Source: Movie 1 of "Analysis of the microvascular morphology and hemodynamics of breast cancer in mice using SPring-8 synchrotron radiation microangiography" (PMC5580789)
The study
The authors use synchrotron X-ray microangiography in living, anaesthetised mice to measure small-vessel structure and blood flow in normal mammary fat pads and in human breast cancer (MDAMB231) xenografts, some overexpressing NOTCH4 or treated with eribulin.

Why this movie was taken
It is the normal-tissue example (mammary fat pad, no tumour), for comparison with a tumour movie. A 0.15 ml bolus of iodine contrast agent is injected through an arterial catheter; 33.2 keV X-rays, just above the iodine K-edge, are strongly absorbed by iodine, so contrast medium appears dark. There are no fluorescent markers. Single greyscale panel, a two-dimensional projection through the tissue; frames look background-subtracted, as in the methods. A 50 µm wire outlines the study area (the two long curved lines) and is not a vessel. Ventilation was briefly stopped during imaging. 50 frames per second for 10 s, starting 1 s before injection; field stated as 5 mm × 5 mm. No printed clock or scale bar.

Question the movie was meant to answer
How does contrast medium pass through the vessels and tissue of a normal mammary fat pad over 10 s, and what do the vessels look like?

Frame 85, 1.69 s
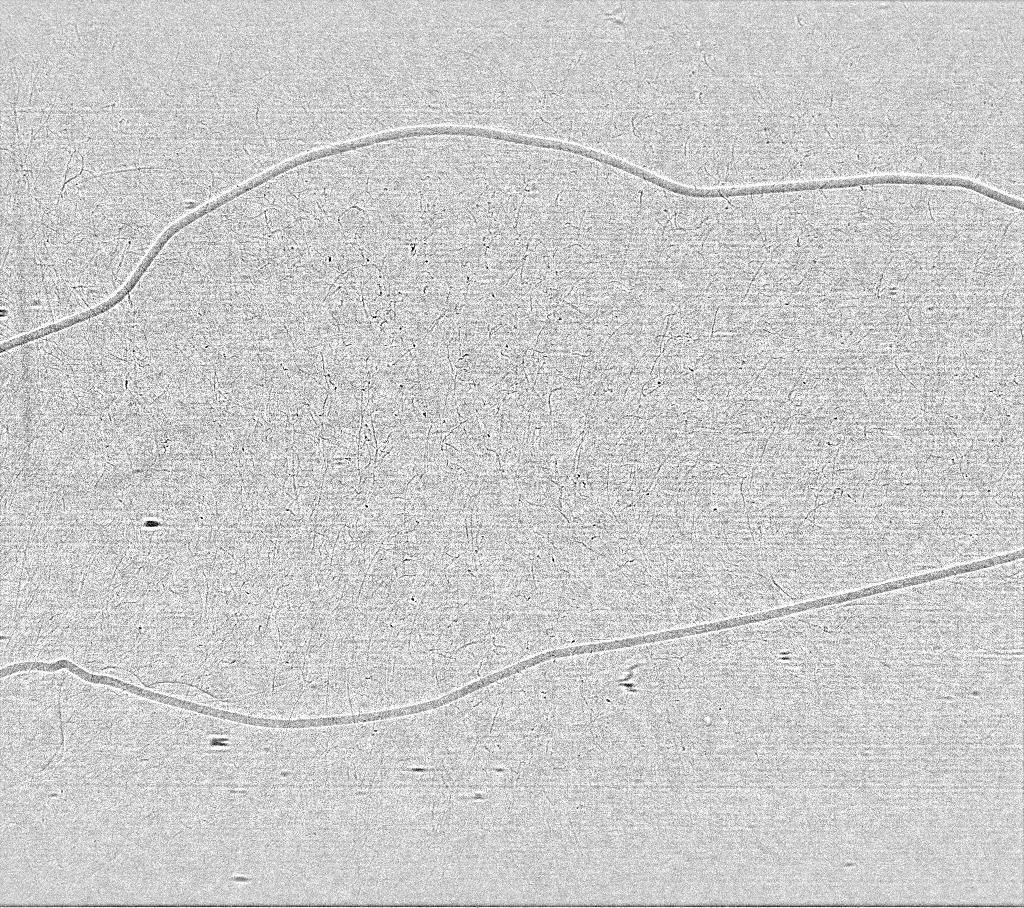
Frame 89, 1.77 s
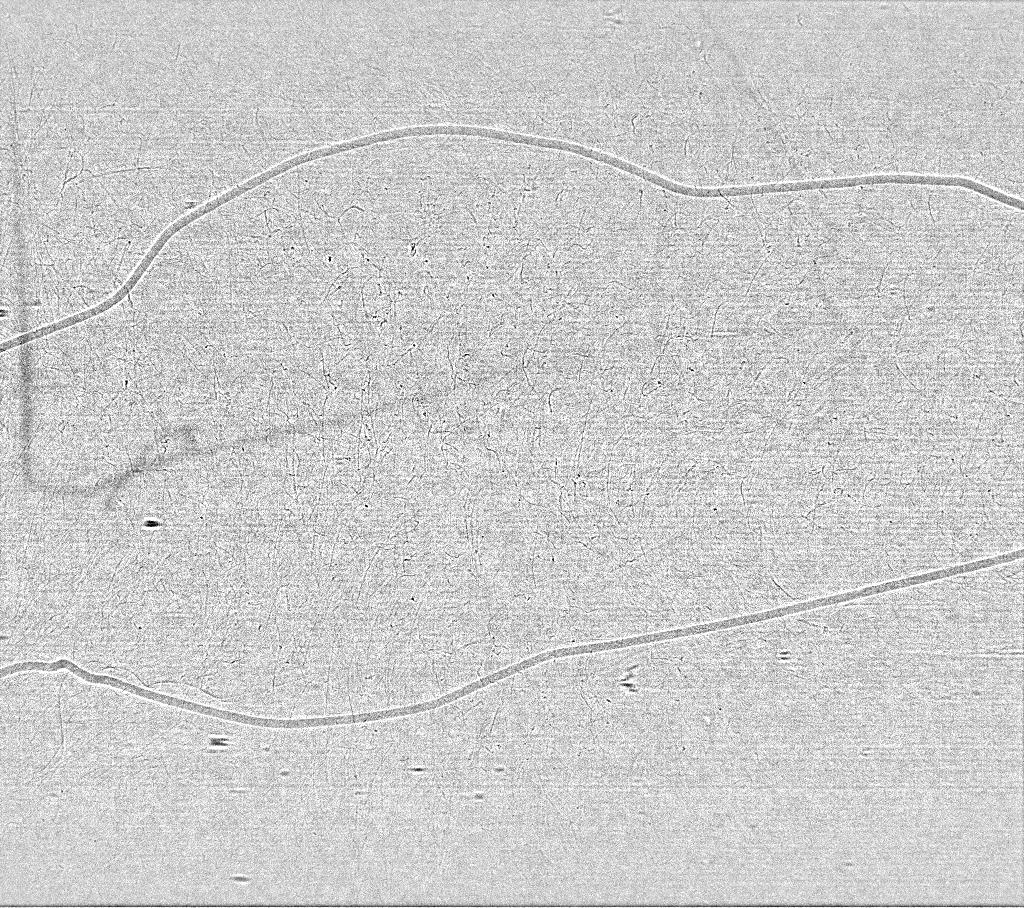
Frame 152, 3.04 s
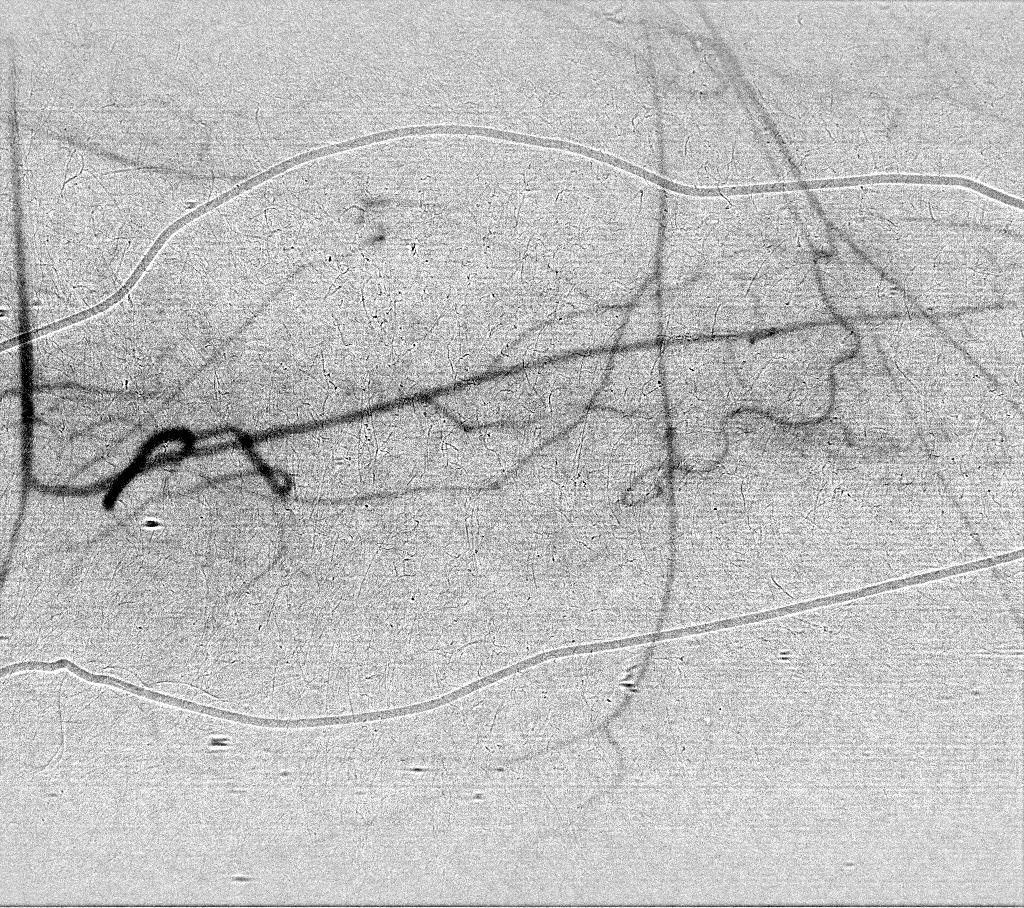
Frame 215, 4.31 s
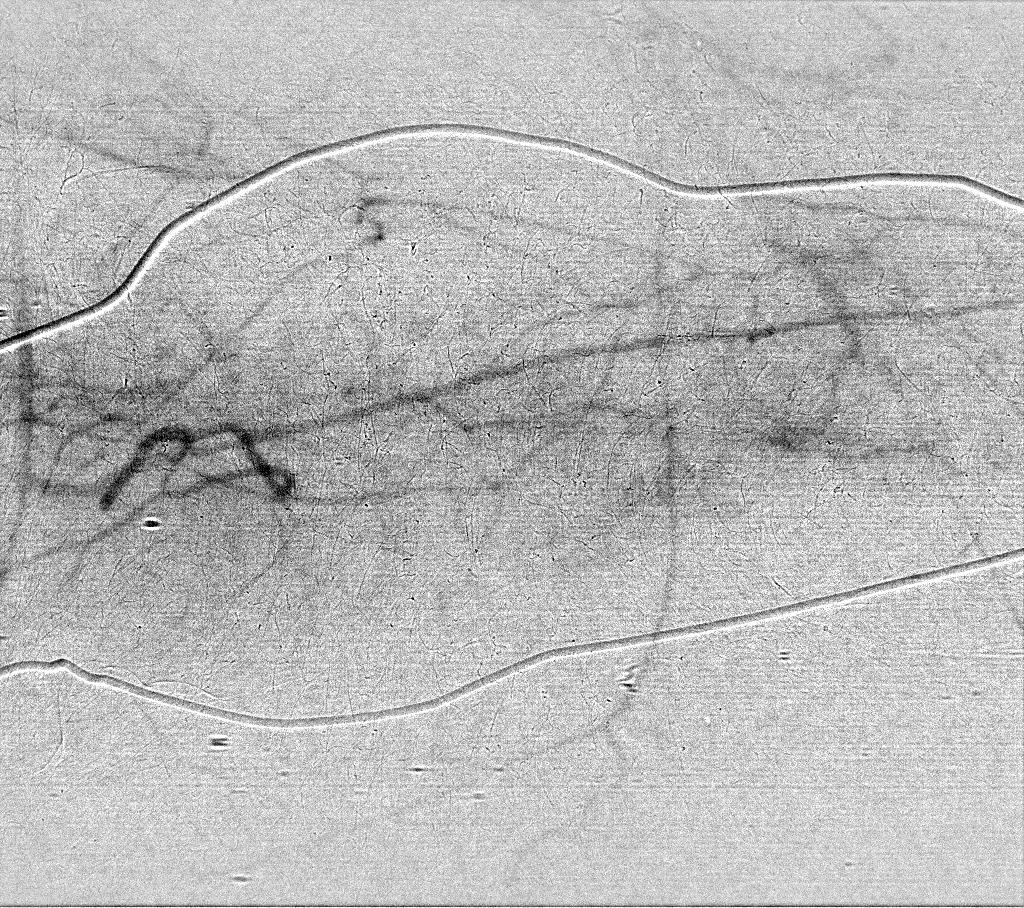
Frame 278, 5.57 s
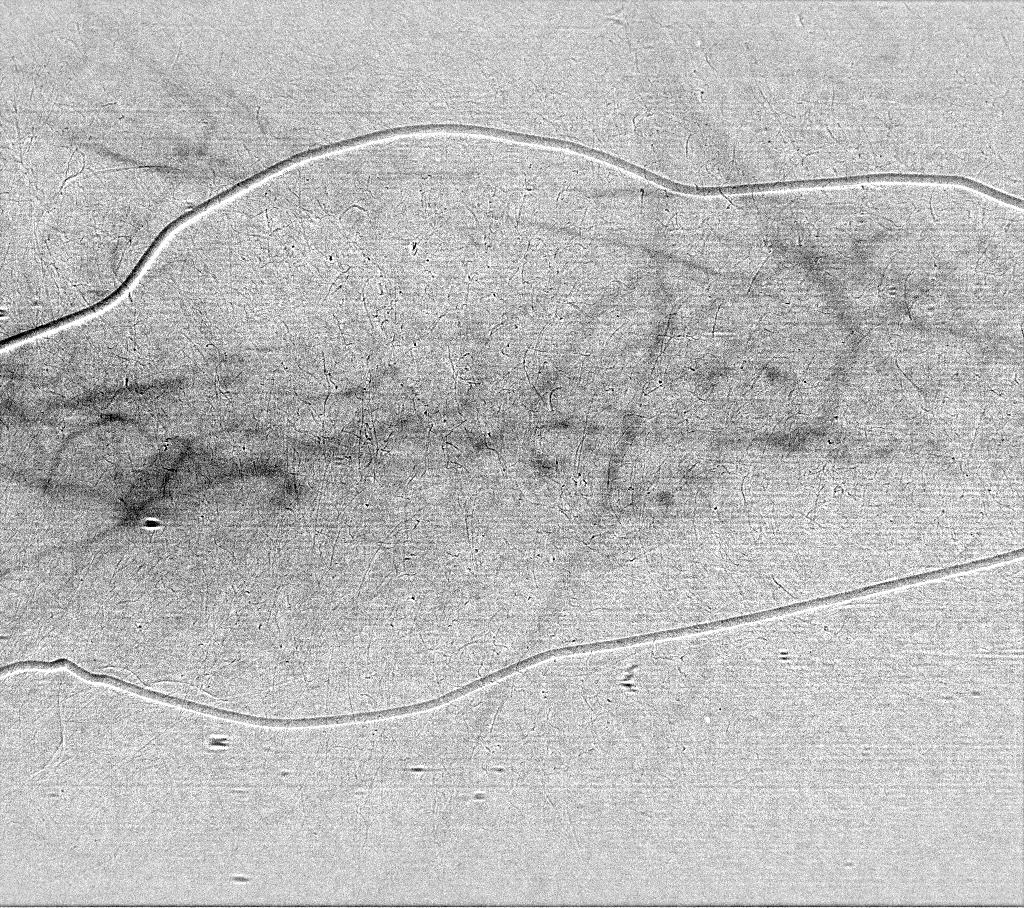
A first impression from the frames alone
A probable vein beside the coil drains early, while the arteries are still full. Frames: the vessel is first traceable near 2.86 s, is clear by 3.42-3.70 s while the first artery, main artery and coil are still densely filled, and later joins the broad venous segment beside the coil. It appears only about 1.2 s after arterial arrival, earlier than the other veins (the first near 4.3 s, the trunk after about 5.5 s). Inference: if it is a vein, one small bed next to the coil has a much shorter transit than the rest of this normal pad, either through short, dense capillaries or through an arteriole-to-venule shortcut. Early venous drainage is usually looked for in tumours, so finding it in normal fat would matter for the comparison. The alternative is a late-filling arterial branch.

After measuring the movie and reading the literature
Late-clearing vessel beside coil: vein or artery?
A thin vessel beside a coiled artery in one normal mouse mammary fat pad fills almost with the arteries but keeps its contrast over a second longer, and this movie cannot settle whether it is an early-draining vein or an arterial branch that clears slowly.

What decides this finding is flow direction and vessel type, and neither can be settled here: no microspheres, wall stain, second projection or second normal movie exists, and my venous direction control was uninformative. The claim covers one vessel in one run.

What is seen is solid. A vessel about 30 µm wide beside the coil keeps its contrast while the arteries clear. In an automatic count over the whole frame, 8 of 118 early-filling segments kept more than half their plateau at frames 265-300; all 3 segments on this vessel did, 1 lay on the nearby arc and 4 elsewhere. The pattern is uncommon but not unique. The first reader's timing needs correcting: signal reaches 10% at frame 106 (2.1 s), only 0.15 s after a neighbouring arteriole and 0.45 s after the first artery.

Its filling leans arterial. It starts before the local haze is half developed. Signal in the far part lags the nearest segment by 7-9 frames, away from the coil. A limb of the coil fills leftward into the same junction, and the side branch follows that limb by 3 frames (CI 0-6). But several measurements go against this. There is no lag beyond the first segment (0, CI -3 to 5), later fronts show no direction, and the nearest segment leads both visible feeding limbs, by 10 and 14 frames, so a crossing vessel may be contaminating it.

Its clearing leans venous. Width at half maximum is 167 frames against 110-119 in arteries and 146-150 in veins. The retained signal runs on in projection through a link to an arc that meets the venous trunk, and the arc fills toward the trunk by 20 frames (CI 16-25). A movement near frame 312 blurs the exact end.

My narrow preference (inference, about 50%) is an arteriole fed from the coil that clears slowly or has a small vein projected over it; constant width does not support a pair. A true early vein is about 35%, a direct shunt about 5%. Even a true vein would need only fast capillaries.

The tumour movie does not help, because its arteries retain contrast (0 of 1). The source paper restricts its analysis to the arterial phase, and none of its six figures shows this vessel. Early venous filling is established in tumours and microsphere passage is the established shunt test. What would be new is the sign in normal fat, which this movie does not prove.

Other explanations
(1) True early-filling small vein beside the coil, about 35%. FOR: retention and slow rise; retained signal continues through the link into an arc whose lower end meets the venous trunk at (46,488); the arc fills toward the trunk, arcB to arcC +20 frames (CI 16-25), and its width is 147 frames, like two other veins (146, 150). AGAINST: lag in the oblique vessel is zero or away from the coil, never toward it; the arc's last step (C to D) reached the search limit and does not count. Ordinary short capillaries would suffice.
(2) Direct artery-to-vein connection, about 5%. FOR: continuity in projection. AGAINST: crossing cannot be told from joining, and the trunk beside the arc is only faintly opacified by frames 205-236, not densely (a check images). No test of a shunt was possible.
(3) Vessel made by movement or subtraction: under 5%; position and width are stable for about 150 frames. The remainder, about 5%, is another arrangement such as an arterial arcade filled from both ends.

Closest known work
PMC5580789 (opened): same movie, no venous timing. 
PMC10416945 (opened at search passages), nearest: early venous filling in glioblastoma, defined as draining veins seen in the arterial phase. Same sign; differs in being human brain tumour with confirmed draining veins. What would be new is the sign in normal mouse fat, but here the vessel is not proven a vein. 
PMC9700524 (opened at search passages): Notch4-driven mouse brain shunts, tested with 15 µm microspheres (about 93% against 25% in one assay); the test missing here. 
PMC3644271 and PMC6354161 not opened (titles and openings). Ten title/abstract searches gave no report of early venous drainage in normal mammary fat; a limited search.

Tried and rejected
Direction from 30-50% fronts and from clearing times: not significant or confounded by the frame-312 movement. 'Right' vessel as an artery control: reversed slope; a check images show it comes from a separate artery, so it was a wrong control, not a pass. Wire registration: software error, not repeated. Cardiac-band fluctuation: oblique at noise (0.72 against 0.65) and small arteries also failed. Mixture fits in a check: all lags ran to the limit, discarded and replaced by fixed-window lags. In a check the venous control (CI 0-30) and arc C to D (at limit) are uninformative. Width change as evidence of a pair: none. Upper link values: too close to the coil to trust.

